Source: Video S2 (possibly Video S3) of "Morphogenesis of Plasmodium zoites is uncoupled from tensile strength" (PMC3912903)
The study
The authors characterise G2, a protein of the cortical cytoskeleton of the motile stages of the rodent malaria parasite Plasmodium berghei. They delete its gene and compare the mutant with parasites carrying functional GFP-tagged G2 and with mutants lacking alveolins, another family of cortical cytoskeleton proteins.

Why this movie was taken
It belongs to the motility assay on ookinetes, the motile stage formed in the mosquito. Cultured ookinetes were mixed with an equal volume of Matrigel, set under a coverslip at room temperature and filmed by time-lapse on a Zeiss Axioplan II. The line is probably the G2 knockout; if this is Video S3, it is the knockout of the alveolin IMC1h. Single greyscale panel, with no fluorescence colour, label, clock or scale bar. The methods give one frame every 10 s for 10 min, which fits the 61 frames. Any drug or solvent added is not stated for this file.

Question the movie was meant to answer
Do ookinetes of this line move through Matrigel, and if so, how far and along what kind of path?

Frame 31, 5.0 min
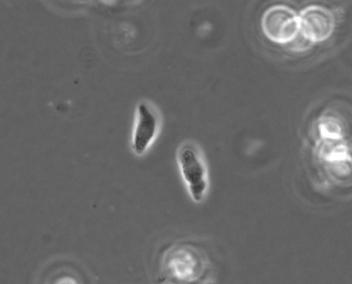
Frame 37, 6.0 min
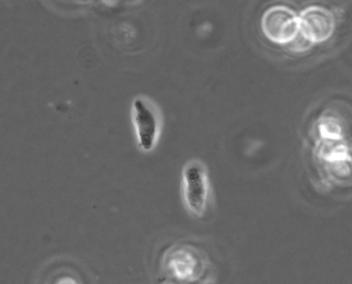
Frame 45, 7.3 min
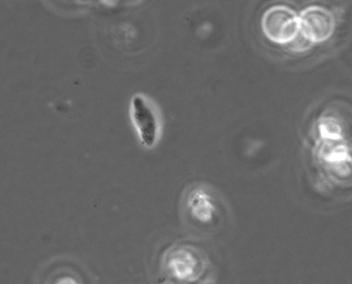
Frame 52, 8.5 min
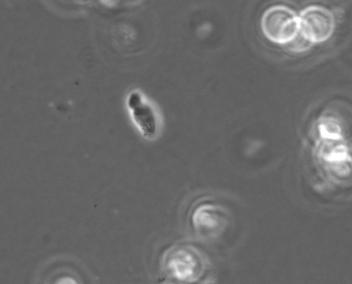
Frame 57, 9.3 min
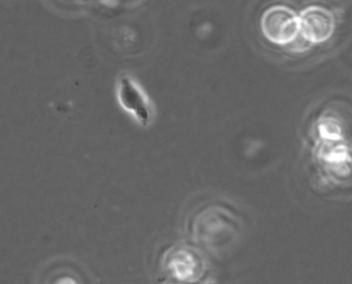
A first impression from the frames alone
The pause and pivot may happen while the body shoulder is parked at the site where the neck later forms. In the frames, the tip has passed the later neck site by about 5.0-5.7 min. From about 6.0 to 7.7 min the step from narrow tip segment to broad body sits close to that site, while the rear slews sideways. A sharp neck then appears there by about 8.0 min and stays nearly fixed until about 9.5 min as the body passes. The near-stop, the pivot and the final surge could therefore be one event: a thin tip gets through a restriction, the wide body jams and swings about it, and then the body is forced through. The notes treat the pivot and the neck mostly as separate. The cause is inference: the restriction could be a gel gap or an adhesion or contraction ring made by the parasite.

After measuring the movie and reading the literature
Parasite turns mostly before reaching the fixed waist
In one slow malaria ookinete a waist stays fixed in the gel after a near-stop, but about 70% of the turn comes before that and is centred well behind the waist site, leaving only a small late turn that might hinge there.

What failed comes first. The idea that stall, pivot, neck and surge are one jam-and-swing event does not hold for the main turn. No gel, force, actin or 3D data exist here, so the cause of the waist is untested. All firm statements concern one slow ookinete and one passage.

In that cell the waist is real. In six measured frames between 49 and 55 it stays within about 2 px in the gel while the tip advances about 9.5 px, and a second segmentation finds the same place. Before it sharpens the cell nearly stops, at 0.3 px per frame in frames 42-44, then accelerates. Stage drift is about 1.2 px.

The body axis turns 82 degrees between frames 21 and 52. Of these, 58 (71%) are complete by frame 36, and the peak rate is at frames 28-29, before the tip reaches the site. In the window the reader named, 6.0-7.7 min, 11 degrees occur. In frames 26-31 two estimates of the pivot agree: about 22 px behind the tip and more than 25 px from the neck site. At frames 31-36 they are still 15-19 px away.

The late remainder, about 24 degrees, is different. Judged from tip and rear, the pivot comes within 5 px of the site at frames 36-46 and 1.7 px at 45-50. Judged from the whole body it stays 12-16 px away. The body bends, so the two cannot be reconciled here. A local hinge near the neck is possible and is the part of the reader's idea that survives. The shoulder's stillness adds little, because tip and rear are nearly still too.

Other waists give a mixed count: two in the faster neighbour look near-fixed but rest on partial masks, and an early one in the slow cell slid about 8 px sideways and vanished. In the other movies the combination was not seen in either of two cells; sd4 was partly tracked and its notch is not gel-fixed, while sd2 could only be judged by eye.

The source paper plots distance and mentions mild meandering only. Constrictions in IMC1h-knockout ookinetes are published, and Toxoplasma constrictions fixed in Matrigel, with stalls and faster late passage, are well counted and tied to inward force. What is left is a single ookinete example, with its timing against the turn. Interest is low.

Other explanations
1. Whole stall, pivot, neck and surge as one jam-and-swing event (about 0.08). For: the stall, neck and surge are consecutive. Against: 71% of the turn is earlier and centred 15-27 px away.

2. Only the late turn (frames 36-50) hinges at the forming neck (about 0.25; compatible with my main reading). For: endpoint pivot 1.7-5.2 px from the site. Against: rigid pivot 11.6-15.9 px; the cell is almost still at 40-45, so the pivot is ill-defined there.

3. Waist made by a parasite attachment ring (about 0.5, as cause of the waist). For: gel-fixed; speed-up towards mid-body as in Toxoplasma. Against: no force, adhesin or actin signal; 1 of 4 waists in this movie was not fixed.

4. Waist set by a gap in the gel (about 0.35, as cause of the waist). For: fixed position fits equally. Against: gel not imaged; tentative recurrence in the neighbour only.

5. Apparent turn from a curved cell rolling or tilting (about 0.15, can coexist). For: uneven halo; other cells leave focus. Against: length 45-48 px through the main turn. Not resolvable in 2D.

6. Drift, focus or splice artefact (below 0.03): a check.

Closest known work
Nearest: PMC9839348 (Stadler 2022, opened). Toxoplasma in Matrigel: constrictions form at the apical end, stay fixed in the matrix, sometimes stall, and passage is faster after mid-body; n=99 parasites, 188 constrictions; inward force measured. Same: fixed waist, stall, speed-up. Differs: organism, wild type, seconds not minutes. What is left: one mutant ookinete with a gel-fixed waist, timed against its turn.

PMC3402405 (Volkmann 2012, opened): IMC1h-KO P. berghei ookinetes in Matrigel show 'drastic shape changes and constrictions'. Same species, stage and gel, possibly the same gene knockout. Differs: no test in the passages read of whether they are gel-fixed.

PMC4286792 (opened in passages): helical ookinete motion, earlier report of stationary rotation. No constriction in the passages read.

PMC8033522 (opened in passages): ookinetes did not enter polyacrylamide gels; smaller pores slowed sporozoites.

PMC6893294 (abstract only): ring junction and body constriction in host cell invasion.

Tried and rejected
Raw off-axis rotation centre: mixes forward glide with turning, so replaced by its projection on the body axis. First width tracking merged with background in several frames; redone with area limits, frames 4 and 56 missing. The darkest threshold in a check tracked only 2 of 52 frames, so robustness rests on three thresholds. Kymographs for the fast cell and sd4 failed. Fast cell retracked from hand-set centres: many partial masks, so waists are tentative and I do not claim its speed or angle. sd4 and sd2 tracking incomplete or failed. For the early slow-down (frames 10-16) the pivot estimates vary with method (endpoint 22.6 px from tip, rigid 38.5 px), so I do not use it as evidence of a mid-body pivot. My first draft gave the late endpoint pivot too little weight; corrected after a check. Pixels not converted to micrometres.

